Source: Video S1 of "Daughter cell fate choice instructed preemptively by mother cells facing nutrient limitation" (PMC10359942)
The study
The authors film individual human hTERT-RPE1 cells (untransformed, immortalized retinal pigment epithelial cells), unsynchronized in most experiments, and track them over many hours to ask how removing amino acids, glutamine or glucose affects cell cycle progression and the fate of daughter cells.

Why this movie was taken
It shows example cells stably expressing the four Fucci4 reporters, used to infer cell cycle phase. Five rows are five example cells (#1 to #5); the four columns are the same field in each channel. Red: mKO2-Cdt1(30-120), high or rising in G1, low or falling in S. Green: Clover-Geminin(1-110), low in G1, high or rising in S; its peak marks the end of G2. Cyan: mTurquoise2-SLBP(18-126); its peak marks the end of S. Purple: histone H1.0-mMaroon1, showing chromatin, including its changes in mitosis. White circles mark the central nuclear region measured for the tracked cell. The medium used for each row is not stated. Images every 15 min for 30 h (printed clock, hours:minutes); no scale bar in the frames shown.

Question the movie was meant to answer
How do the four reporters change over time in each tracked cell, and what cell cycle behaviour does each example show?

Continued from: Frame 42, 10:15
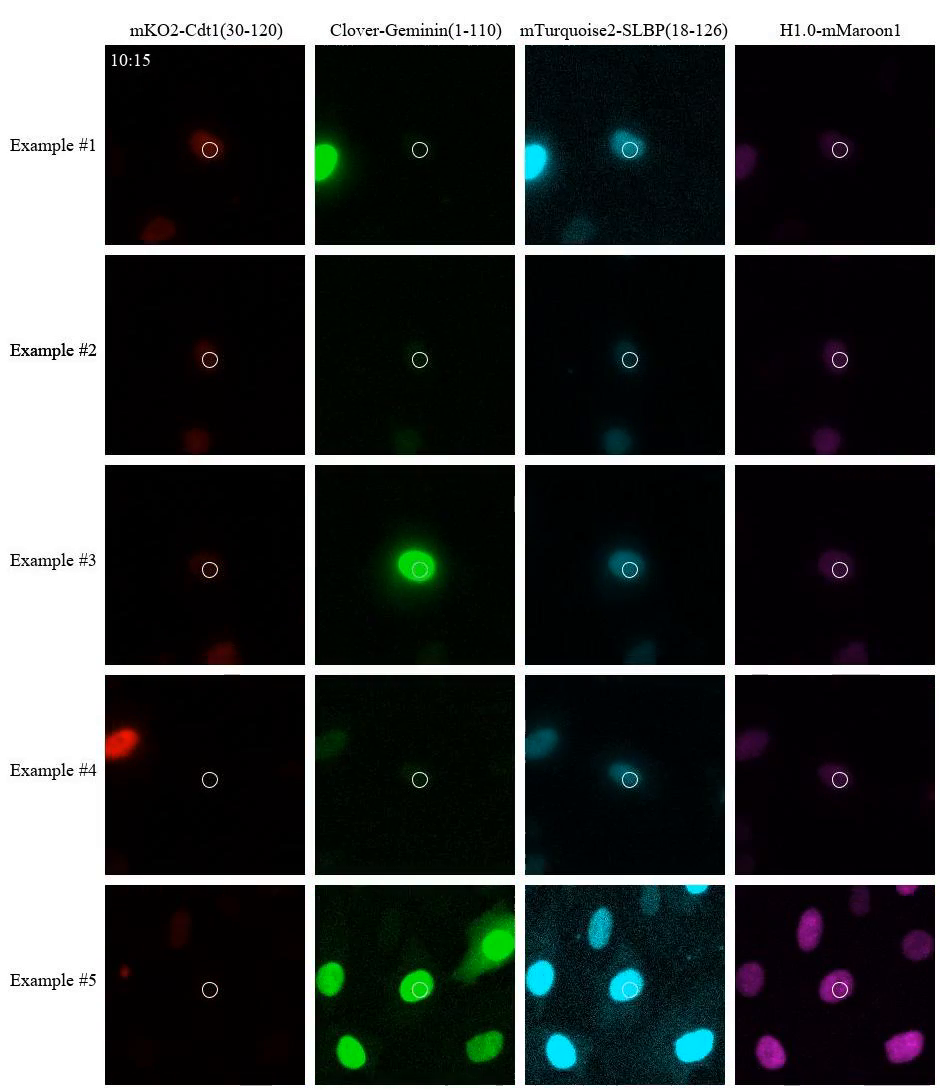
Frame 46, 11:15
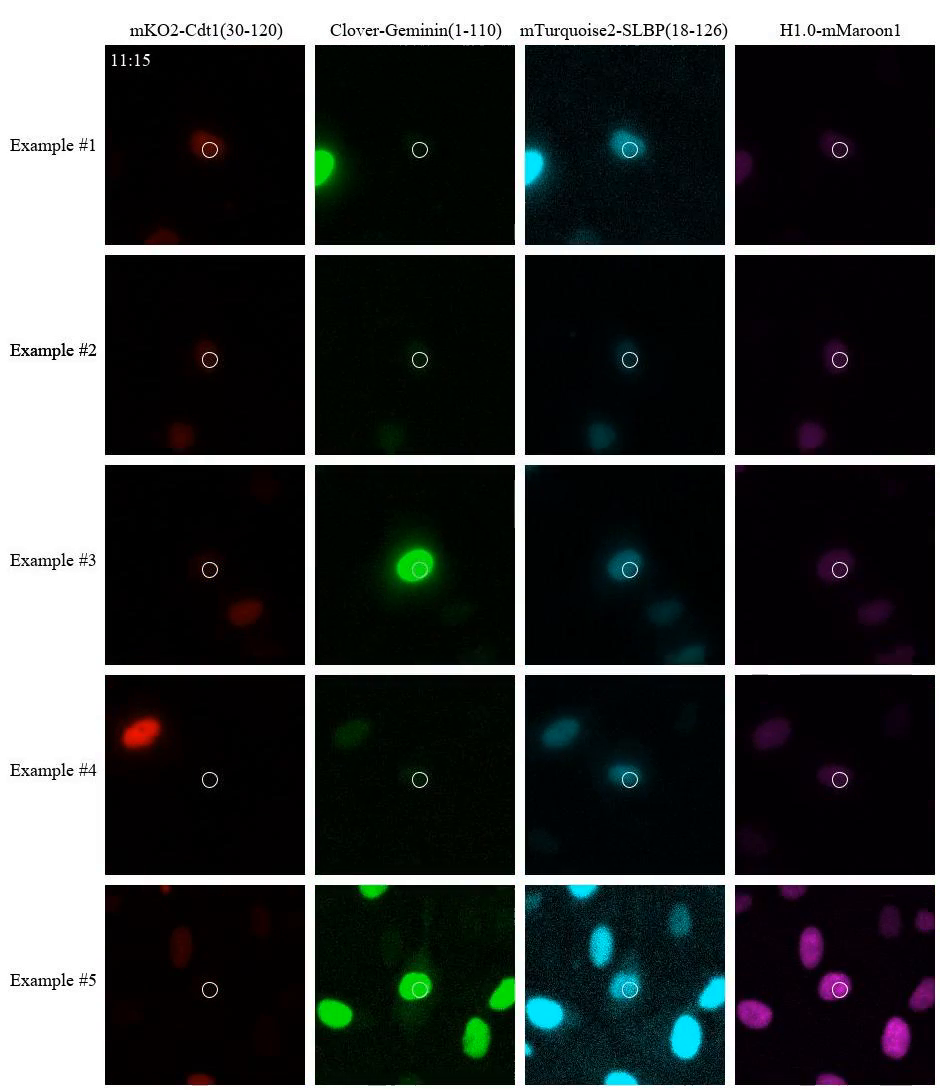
Cell #5 is finishing S phase and passing quickly through G2 toward mitosis. Its SLBP falls from about 10:30 and has lost roughly a third of its cell total by 11:15, while Geminin stays high and chromatin remains visible. Neighbouring nuclei keep strong SLBP, so the loss is specific to #5. Most of the fall comes while Geminin is still concentrated in the nucleus, so destruction fits better than leakage through an opening envelope. This suits end-of-S destruction of SLBP, which other work links to phosphorylation by cyclin A-CDK1 (PMC12775136). By 11:15 faint Geminin also lies in the cytoplasm and the chromatin is brighter and denser, so #5 is probably already close to mitotic entry with SLBP only partly cleared. Counting from the Cdt1 peak near 02:30, S has taken roughly eight hours, with little time left for G2.

The Geminin-leaking neighbour of #5 did enter mitosis: by 10:30 Geminin fills a rounded cell around compact, bright chromatin. It then moves to the edge of view, so its division cannot be followed.

#3 keeps Geminin and SLBP, still consistent with S phase. #1, #2 and #4 show no transition.

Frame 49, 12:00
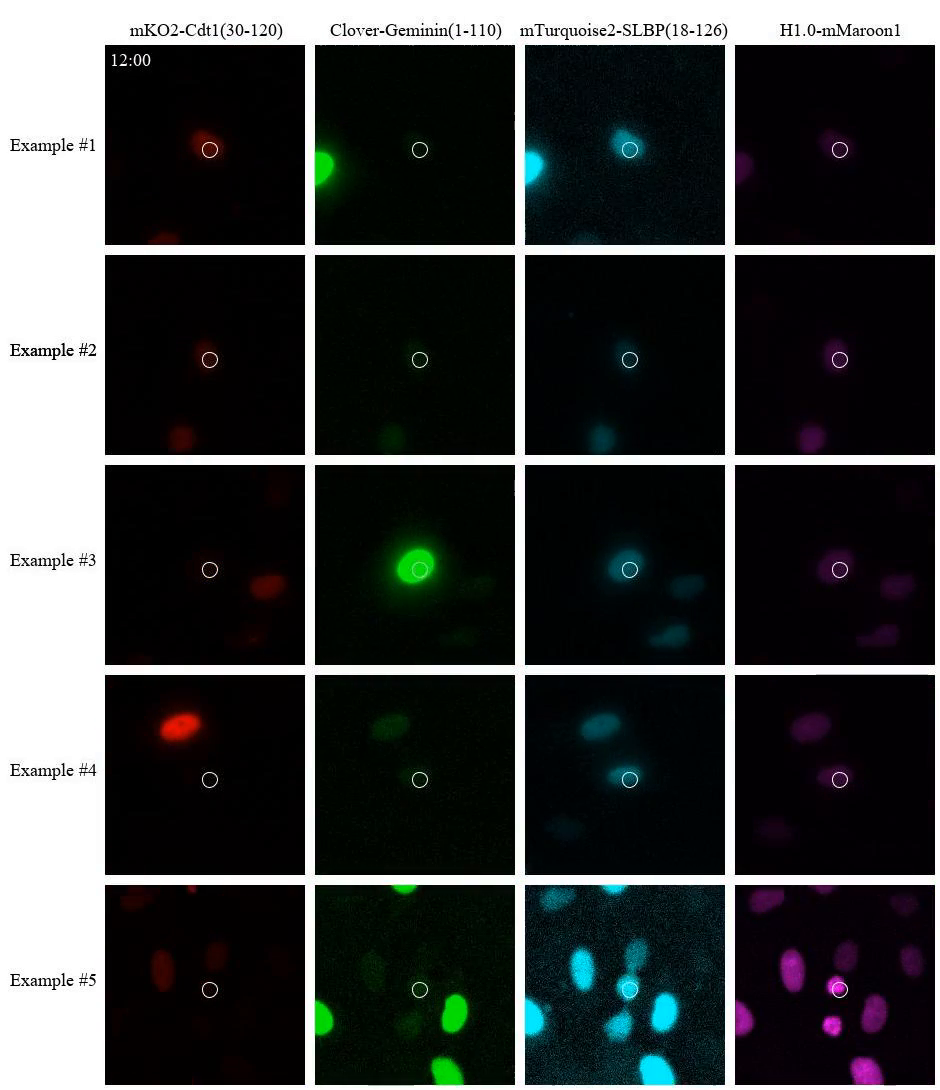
Cell #5 divides, completing the transition its reporters had been leading up to. By 11:30 it has rounded, with Geminin throughout the cell around compact, bright chromatin, as expected once the nuclear envelope opens and chromosomes gather on the spindle. At 11:45 two chromatin masses are separated, each in a daughter still holding Geminin. By 12:00 Geminin is nearly gone from both while their chromatin remains compact and in view, so rapid APC/C-driven destruction is the best explanation.

Rounding raises the SLBP signal only a little, well short of its level two hours earlier, which supports real SLBP destruction before mitosis, though an incomplete one: SLBP persists in both daughters. The circle now follows one of them. From the Cdt1 peak near 02:30 to rounding, S and G2 together took about nine hours. The interval from SLBP's first fall to rounding was only about an hour, so G2 was short.

#3's Cdt1 has sunk almost to background while it keeps Geminin and SLBP; #1, #2 and #4 show no transition.

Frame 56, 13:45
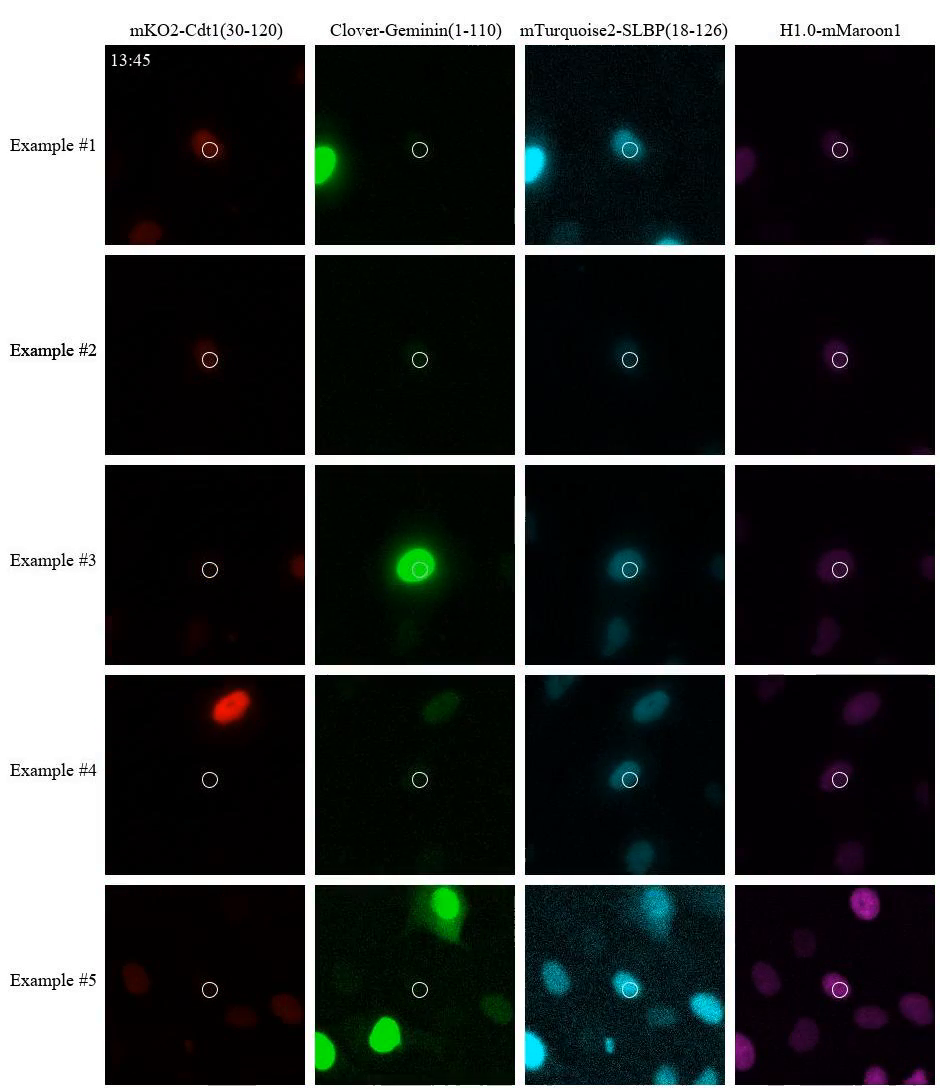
The daughter of #5 is rebuilding a G1 nucleus. Its compact mitotic chromatin loosens from about 12:15 to 12:30 and becomes a smooth oval nucleus by 13:45, with SLBP now concentrated over it, so nuclear import has probably resumed. Its sister's chromatin loosens over the same hour as that cell moves away. Geminin stays absent, consistent with active APC/C-Cdh1. Cdt1 is not yet clearly visible either, as expected so soon after division, when new reporter must be made and mature.

A Geminin-rich neighbour of #5 is probably entering mitosis. By 13:45 Geminin has spread into a tapering cytoplasm, while nuclear SLBP falls sharply within 15 to 30 minutes and also becomes diffuse. Leakage may therefore add to any SLBP destruction here.

#3 has now held high Geminin for nearly 14 hours with SLBP retained, and its Cdt1 has reached background, whereas #5 went from Geminin rise to division in about ten. A slowed or stalled S phase is increasingly plausible. #1, #2 and #4 show no transition.

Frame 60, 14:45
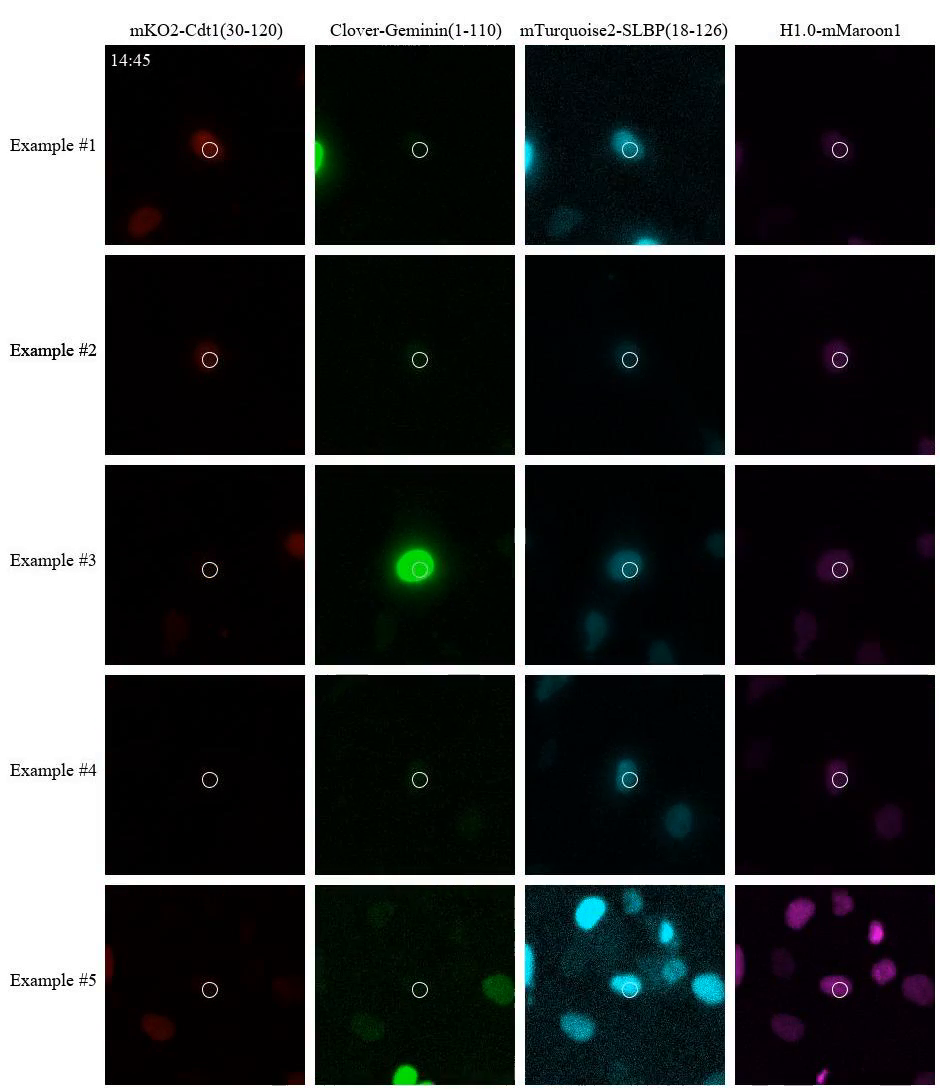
A Geminin-rich neighbour of #5 carries out mitosis within an hour of its reporters leaking into the cytoplasm. By 14:00 it has rounded around a bar-like metaphase plate, and by 14:15 two chromatin bars have separated into round daughters still rich in Geminin. Geminin is nearly gone by 14:30 while the chromatin stays compact, again fitting APC/C-driven destruction. By 14:45 one daughter's chromatin has loosened ahead of its sister's.

SLBP is intense throughout the rounded cell at 14:00, too quickly to be resynthesis, so its 13:45 fall was mostly leakage into a thin, spread cytoplasm. This differs from #5, whose SLBP fell before Geminin left the nucleus and recovered only slightly on rounding. Cells here therefore enter mitosis with different amounts of SLBP left.

A second Geminin-rich neighbour leaks Geminin at 14:15 and shows compact chromatin by 14:30, so it too is probably in mitosis, though it is partly out of view.

#5's daughter remains Geminin-negative, consistent with early G1. #3 still holds Geminin and SLBP without dividing; #1, #2 and #4 show no transition.

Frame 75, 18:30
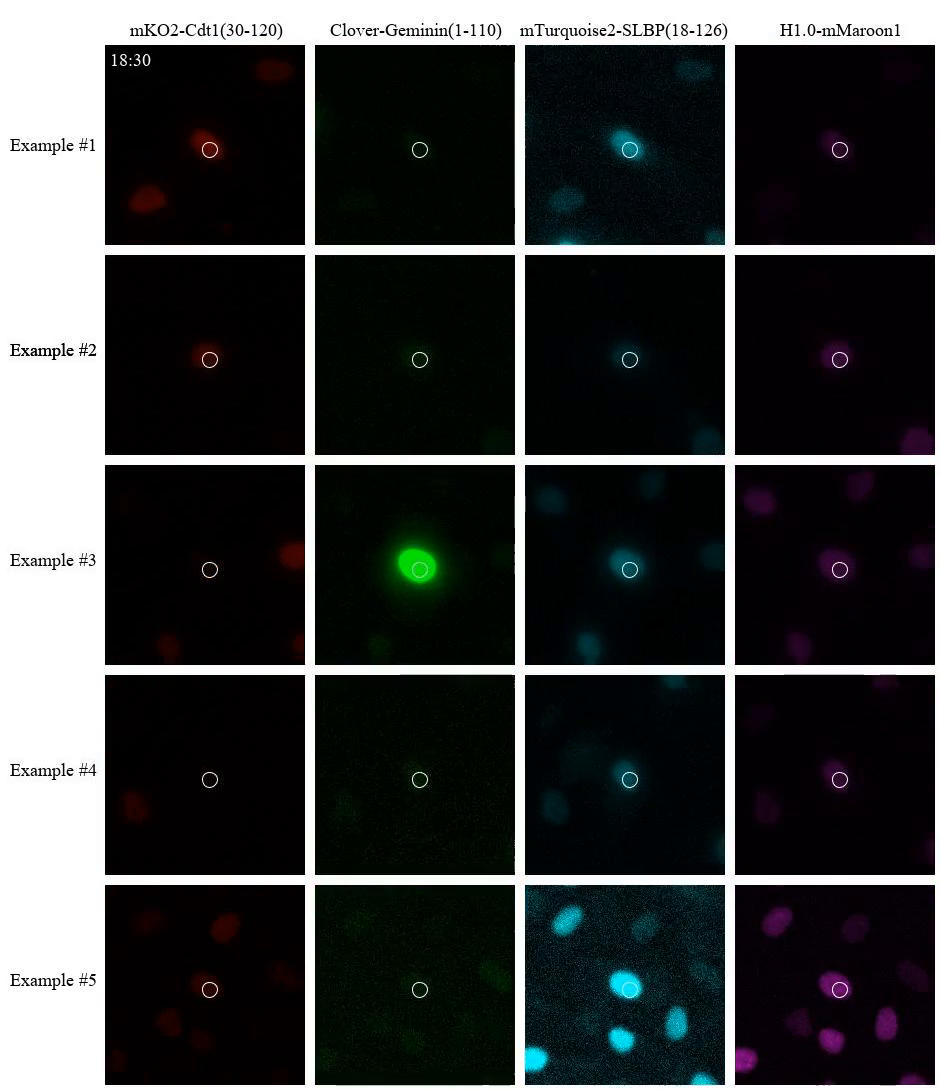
The tracked daughter of #5 is advancing through G1. Its chromatin is now a broad, smooth interphase nucleus with strong SLBP. Its Cdt1 begins to rise at about 15:00, some three hours after division, and by 18:30 has climbed to near the level its mother reached before S, while Geminin stays absent. This fits continued APC/C-Cdh1 activity, with Cdt1 reporter accumulating because SCF-Skp2 is not clearing it. Several neighbours also show weak Cdt1 and almost no Geminin, so much of the visible field is now G1-like, although one Geminin-rich cell simply left the view.

#3 still holds high Geminin and SLBP without visible Cdt1 or division. With more than 18 hours of Geminin, an S-phase stall is now more likely than slow progress.

#1 remains in G1, with Cdt1 gently rising and no Geminin for the whole record. #2 has accumulated Cdt1 steadily, to more than three times its starting level, still without Geminin, so it is in a long G1 or a G0-like state; in mouse 3T3 cells, this Cdt1 reporter can keep accumulating for over 14 hours in spontaneous G0 (PMC8703172). #4's SLBP dims modestly without any Geminin, which argues against an end-of-S loss; reduced reporter synthesis is one possibility.

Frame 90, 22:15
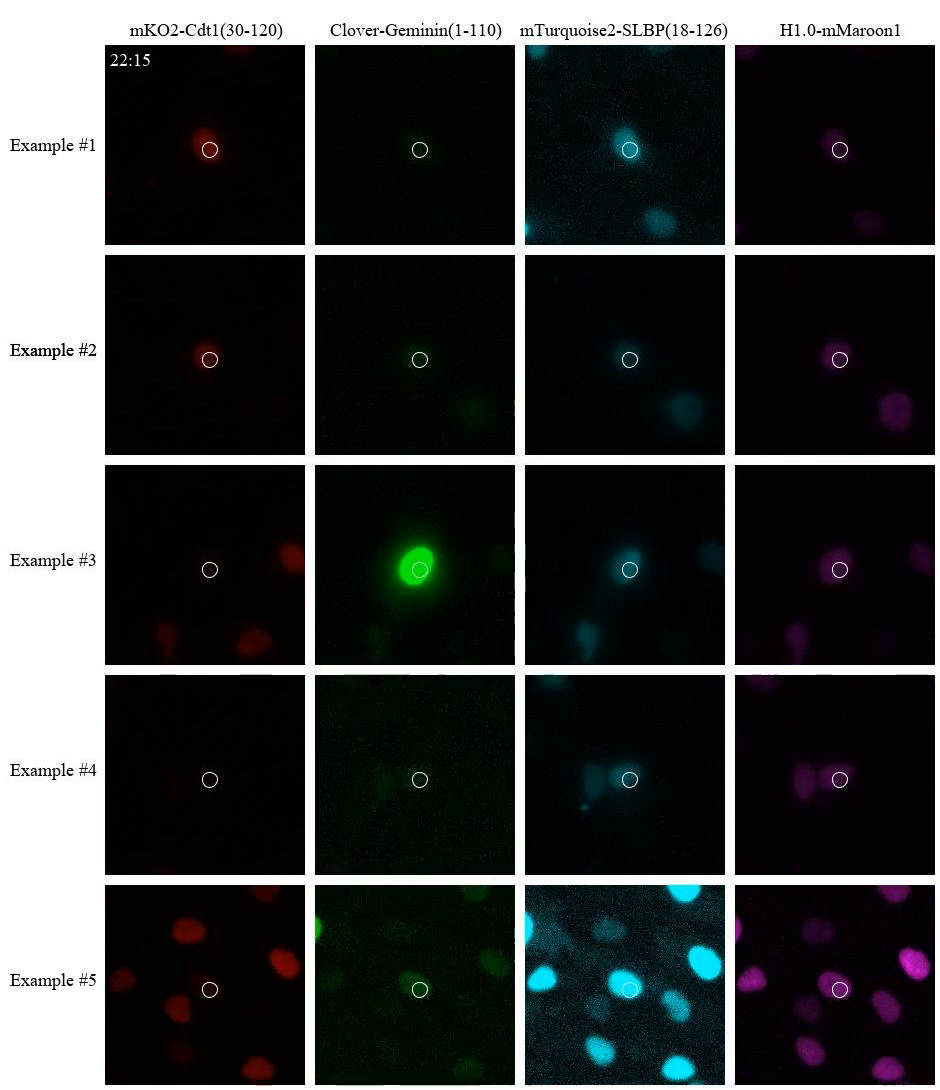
The tracked daughter of #5 leaves G1 for a second S phase about nine hours after its birth. Its Cdt1 climbs to a peak at about 20:30, matching the peak its mother reached before S, then loses more than half of that height by 22:15. Over the same hours Geminin emerges from background and fills the nucleus. These opposite changes suggest APC/C-Cdh1 is shutting off and SCF-Skp2 is clearing Cdt1. At 20:30 several neighbours carry similar Cdt1, but theirs keeps building up without Geminin, so they stay G1-like while only the daughter turns. Strong SLBP fits early S. The two Cdt1 peaks, in mother and daughter, lie about 18 hours apart, a measure of this lineage's cycle length.

#3 remains Geminin-high and SLBP-positive beyond 22 hours, with a smooth interphase nucleus and no sign of mitosis. Retained SLBP favours a stall within S over a G2 arrest.

#4 has not divided: its new companion is a neighbour that migrated alongside, and neither nucleus passed through visible condensation. #1 and #2 keep Cdt1 without clear Geminin, consistent with prolonged G1 or G0-like arrest; #2's Cdt1 is still rising.

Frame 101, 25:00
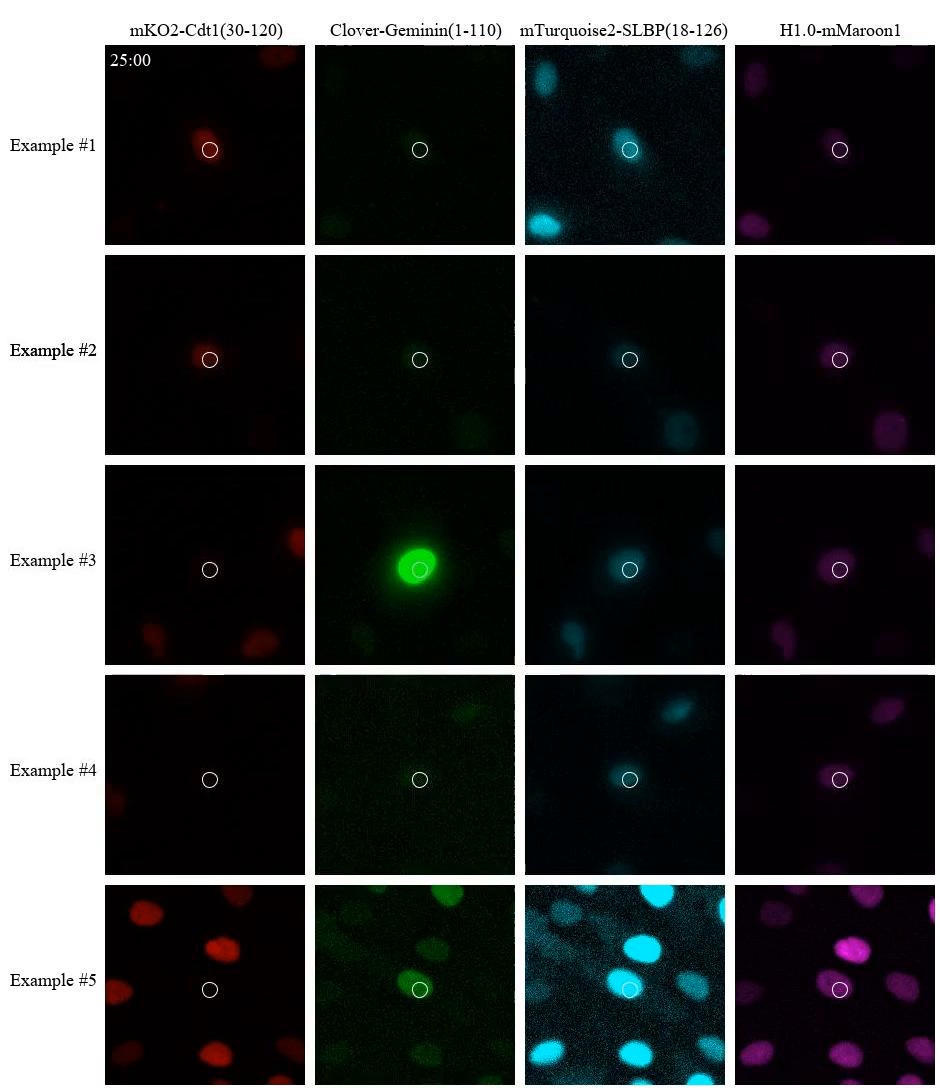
The tracked daughter of #5 has entered S phase and is moving through it: its Cdt1 finishes falling and reaches background by about 23:15, while nuclear Geminin rises by about two thirds to 25:00. This sustained, opposite change fits APC/C-Cdh1 staying off while SCF-Skp2 keeps Cdt1 cleared. Strong SLBP suits early S. Cdt1 turned down soon after 20:30, so G1 lasted roughly nine hours from birth near 11:45, and this lineage has divided and recommitted within one recording. A neighbour also gains Geminin while keeping weak Cdt1 and strong SLBP, consistent with crossing G1/S. Others keep high Cdt1 and little Geminin, so the cells are not synchronized.

#3 remains Geminin-high and Cdt1-negative after 25 hours, without condensation or division. SLBP persists, dimming slowly in a nucleus of nearly constant size, so an S-phase stall still fits best.

#4's companion migrates away, confirming that it was not a sister, and a very Cdt1-rich neighbour passes by while #4 stays Cdt1-negative. #1 and #2 keep Cdt1 without clear Geminin, still G1- or G0-like.

